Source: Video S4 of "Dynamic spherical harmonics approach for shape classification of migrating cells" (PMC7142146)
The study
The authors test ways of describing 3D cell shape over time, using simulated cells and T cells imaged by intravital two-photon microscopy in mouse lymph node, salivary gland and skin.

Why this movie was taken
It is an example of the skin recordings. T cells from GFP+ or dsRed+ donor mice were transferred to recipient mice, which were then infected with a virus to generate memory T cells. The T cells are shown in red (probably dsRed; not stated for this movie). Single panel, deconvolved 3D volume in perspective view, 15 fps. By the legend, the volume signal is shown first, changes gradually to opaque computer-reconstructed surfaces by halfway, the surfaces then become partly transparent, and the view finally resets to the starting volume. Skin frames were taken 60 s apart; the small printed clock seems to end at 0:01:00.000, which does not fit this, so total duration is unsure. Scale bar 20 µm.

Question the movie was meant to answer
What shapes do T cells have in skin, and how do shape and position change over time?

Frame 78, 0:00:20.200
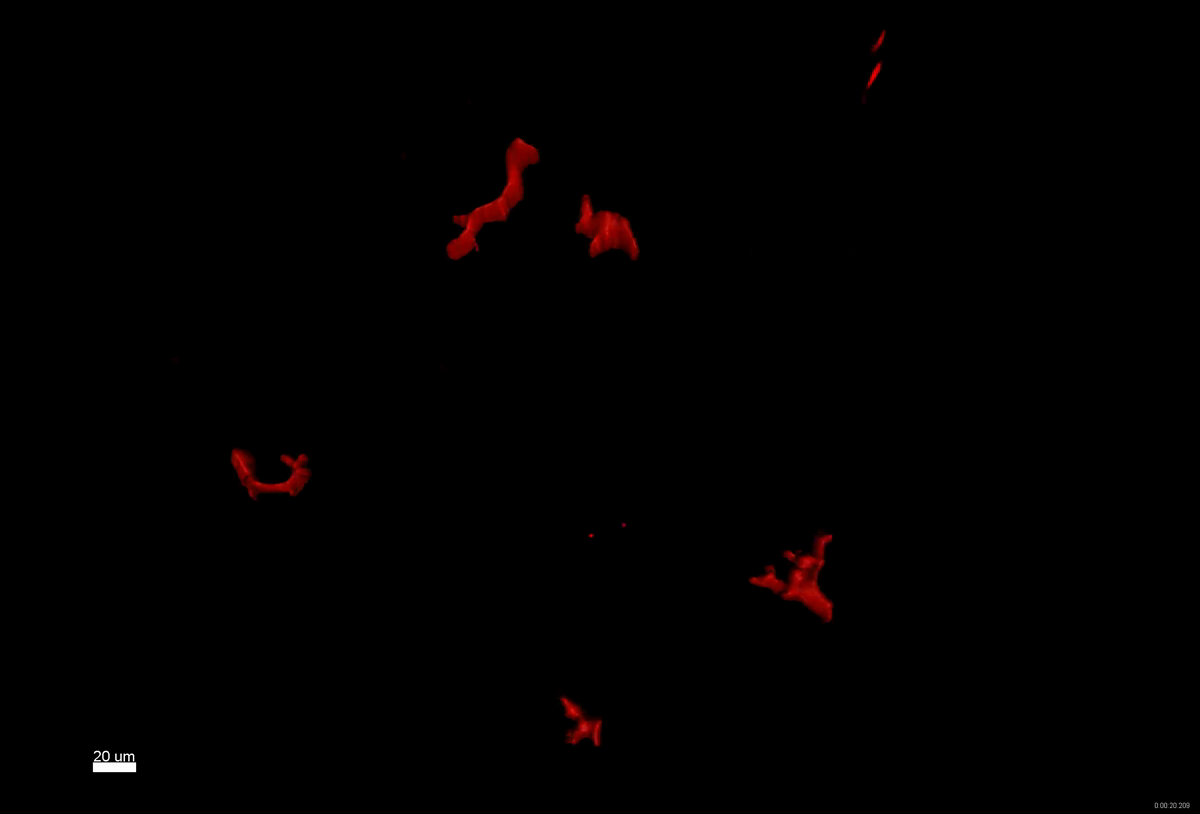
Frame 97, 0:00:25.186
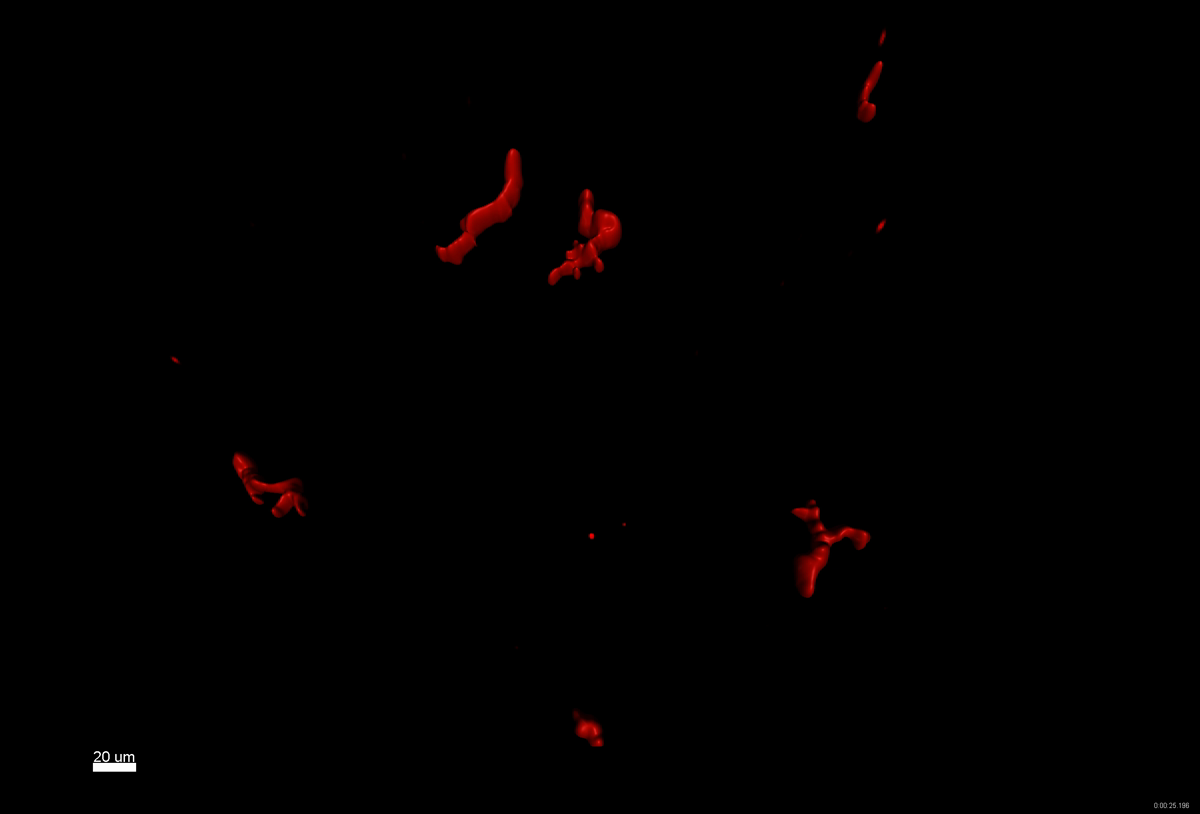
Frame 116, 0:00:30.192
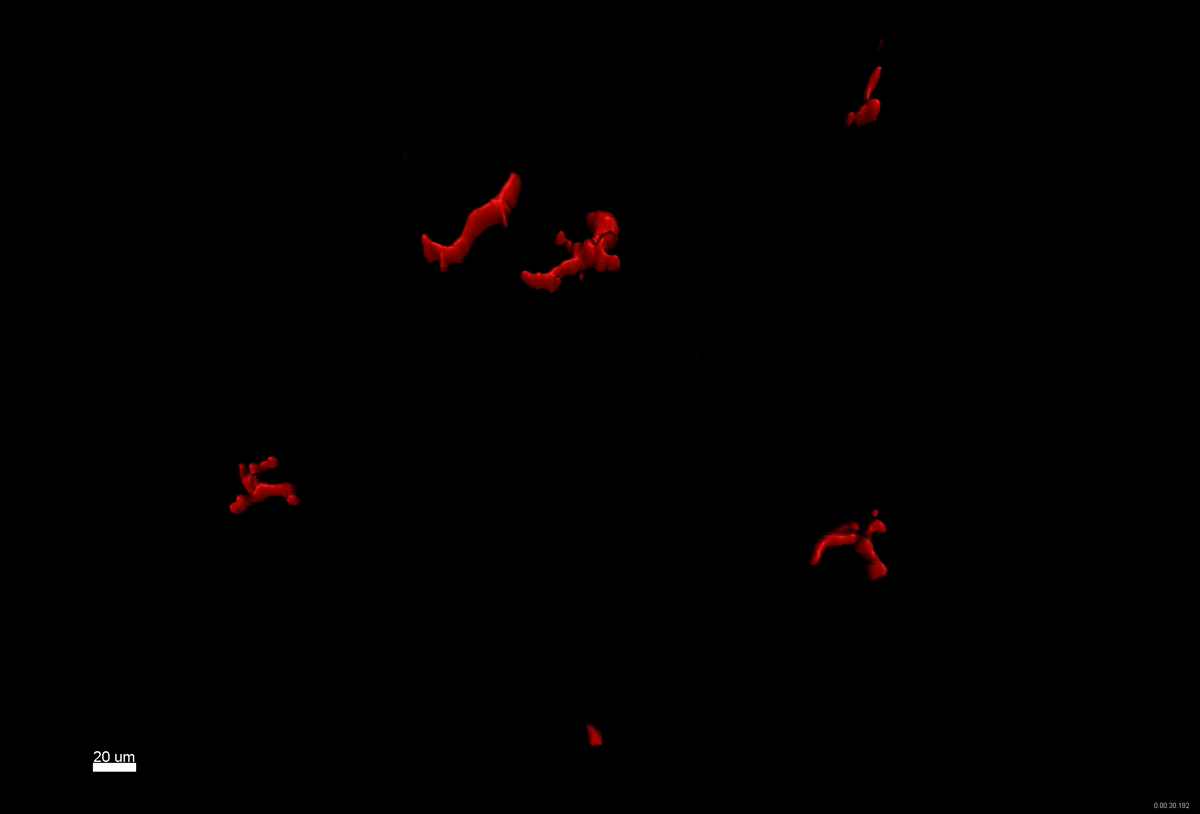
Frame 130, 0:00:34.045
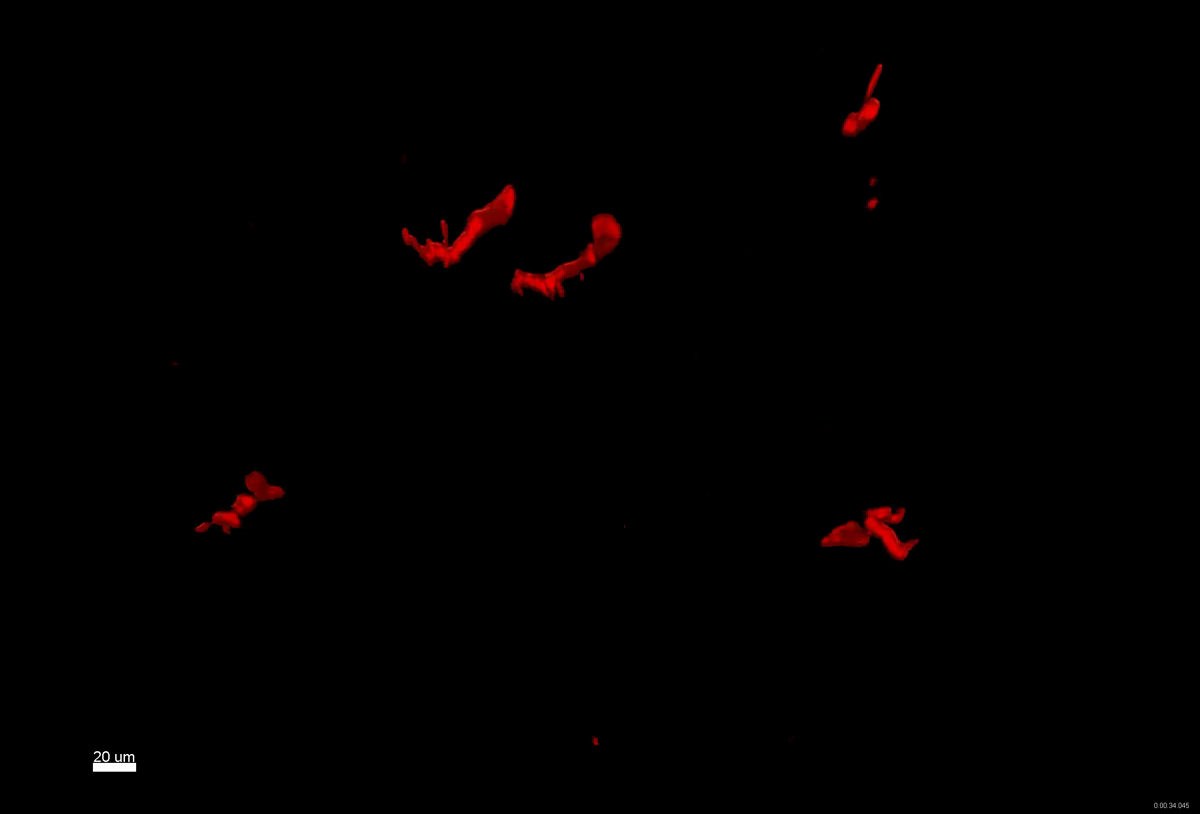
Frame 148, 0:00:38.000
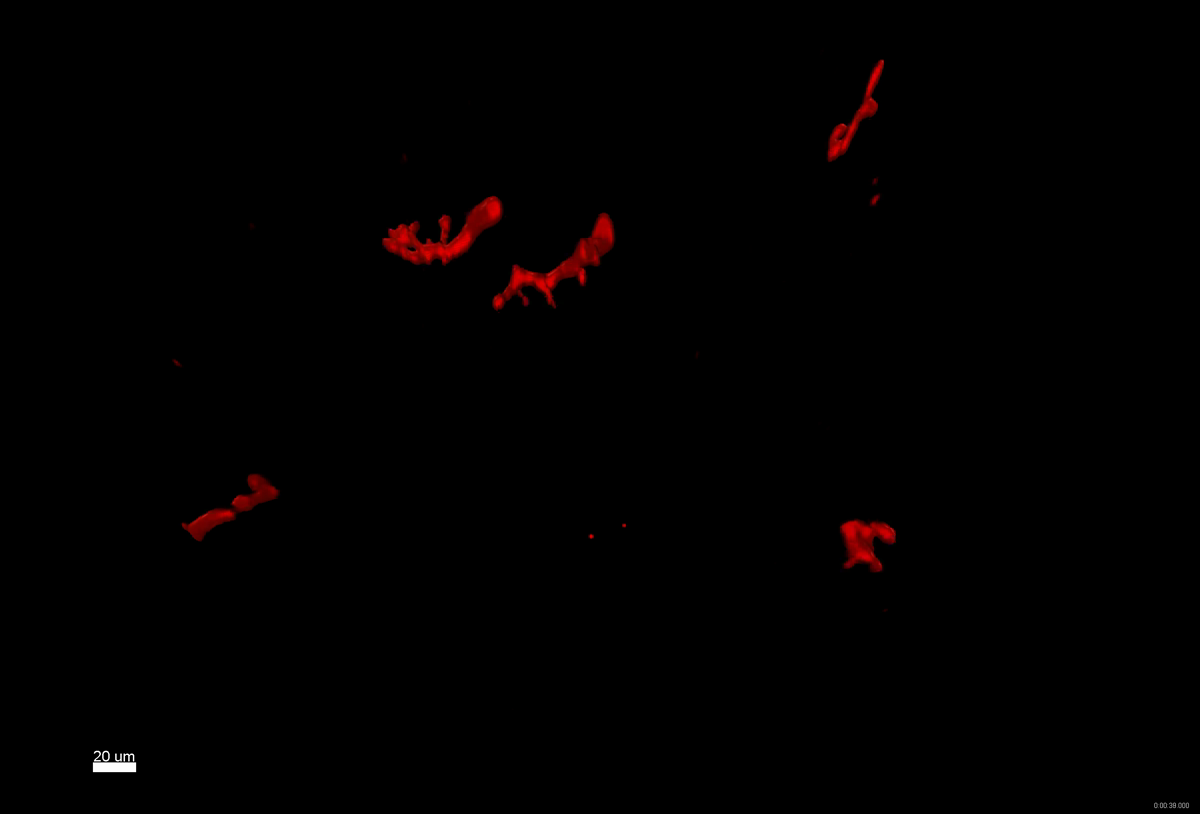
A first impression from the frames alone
One T cell reverses direction twice around a fixed body, with the order of steps swapped. Seen: around frames 69-78 the cell loses its long lower-right arm, and only then (82-97) does the opposite lower-left arm lengthen into a front. In the second reversal the order is opposite: new arms grow from the rounded rear (185-219) while the old lower-left tip stays extended, and the tip withdraws only at about 219-221. Known: T cell polarity is thought to depend on competition between protrusive front and contractile rear. Inference: the same cell may use two routes, one where collapse frees the cell to repolarise and one where a new front overrides the old one. This is one cell, and small lobes near the later front already existed before the first collapse.

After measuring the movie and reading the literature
T cell reverses twice; swapped order not secure
One memory T cell in mouse skin changed the direction of its long arm twice in about an hour, but whether the order of pulling in and growing out was swapped depends on how it is scored, because the old arm had already shortened by about a third before the second new front appeared.

The cell beside the long upper cell reverses twice. A spot on its body stays within it at 63 of 63 points, while its long arm points lower right, then lower left, then upper right. About 62 time points at 60 s make this roughly an hour.

What fails or is missing comes first. This is one cell, two events, seen in one projection. There is no actin, myosin or matrix signal, so cause is untested. No other skin cell serves as a clean replicate: one is forked and its lag changes sign with the window, another is unstable, and a third, which speaks against my reading, lies at a straight edge of the displayed region.

Is the order swapped? In the second reversal the lower-left arm does not stay extended until the end. It falls from 139 px at frame 152 to 95 px at frame 181, while the opposite end is still rounded (8 to 11 px). Only from frame 185 does the new arm grow, so 46% of the old arm's loss precedes it. The remnant then stays for about eight minutes beside the growing arm and is withdrawn within one or two time points. Area and brightness do not fall at that step, though exit in depth remains possible.

In the first reversal, the old arm collapses at frames 70-78 and the lasting lower-left arm grows afterwards, as reported. But a lower-left arm had already reached 54 px before the collapse, and then withdrew.

Scored by onset, shortening comes first in 2 of 2 reversals (leads of 8 and 6 time points, stable across windows), although the first of these refers to an earlier shortening at frames 24-55. Scored by half of peak length, the order is swapped: the old arm is below half at 78 before the lasting new arm at 85, whereas the second new arm passes half at 196 and the old falls below half only at 221. The first reader saw something real in the late phase, but a rule that changes with the criterion cannot carry two mechanisms.

The plainest account is competition among arms, a known behaviour. HL60 cells show old and new fronts in a tug-of-war during reversal, and losing fronts retract; dendritic cells retract surplus protrusions. The source paper notes many protrusions in skin T cells; its T-cell figures show static shapes and classifier accuracy, not reversals. Salivary-gland cells also reverse, with ends turning almost together, but that test was less thorough. What remains new is one descriptive case in skin.

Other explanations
1. No fixed order (about 27%): arms extend and withdraw semi-independently and two events cannot set a rule. For: arms that grew and withdrew without taking over (upper-right fr 28-62, lower-left fr 62-74); other skin cells give no stable sign. Against: both focal reversals share the onset order.
2. Two distinct routes, as the first reader proposed (about 15%). For: half-length order differs between the two reversals; a remnant arm coexists with the new front for about 8 min. Against: prior loss of 46% in the second, and prior new-side arm in the first; no molecular evidence.
3. Projection, depth or display artefact (about 3% for the whole effect). For: one 45-degree view, 10-26 slices of 2-4 µm, volume-to-surface display change, area drop from 2805 to 2187 px at the first collapse. Against: thresholds and anchors agree, and most changes are graded over many points.

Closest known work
Nearest: PMC8595366 (opened, passages): HL60 neutrophil-like cells reversed by light in straight channels; reversal is multi-step with a 'tug-of-war between the original and emerging front'. Same: old and new fronts coexist. Differs: imposed signal, 1D channel, Cdc42 reporter, and the rear becomes a front first.
PMC10150694 (opened, passages): HL60 competing fronts; a losing front usually retracts fully before it can protrude again. Same: competition ends in retraction of one front. Differs: forced fork, other cell type.
PMC7265309 (opened, passages): dendritic cells extend several protrusions and retract all but one, through microtubules, Lfc and myosin. Same: branched cell resolving arms. Differs: cell type, devices.
PMC5614560 (opened, passages): HL-60 pseudopods linked to turning.
PMC2808253 (not opened; abstract): microtubules and T cell polarity.
Left as new: only this descriptive case of a skin memory CD8 T cell in vivo with two scored reversals. Searches in checks gave no paper scoring this.

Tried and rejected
Other skin cells as replicates, none usable: the right cell's lag runs from -4 to +18 with window and often falls on a window edge, and it is forked; the left cell runs from -24 to +14; the upper-right cell gives steady -2 and a second event of -7 to -27, against the focal order, but it sits at a straight edge of the displayed region and seems cut there. I exclude it for that reason; counted naively in a check, only 2 of 5 skin events were front-first, both in the focal cell. No upper-cell reversal was found. Gain/loss cross-correlation was uninformative (-0.09 to 0.31). SMG tracks merged or split (area jump up to 4.6-fold), and those events were dropped. The faint speck at fr 221-226 is too small to call a shed fragment.

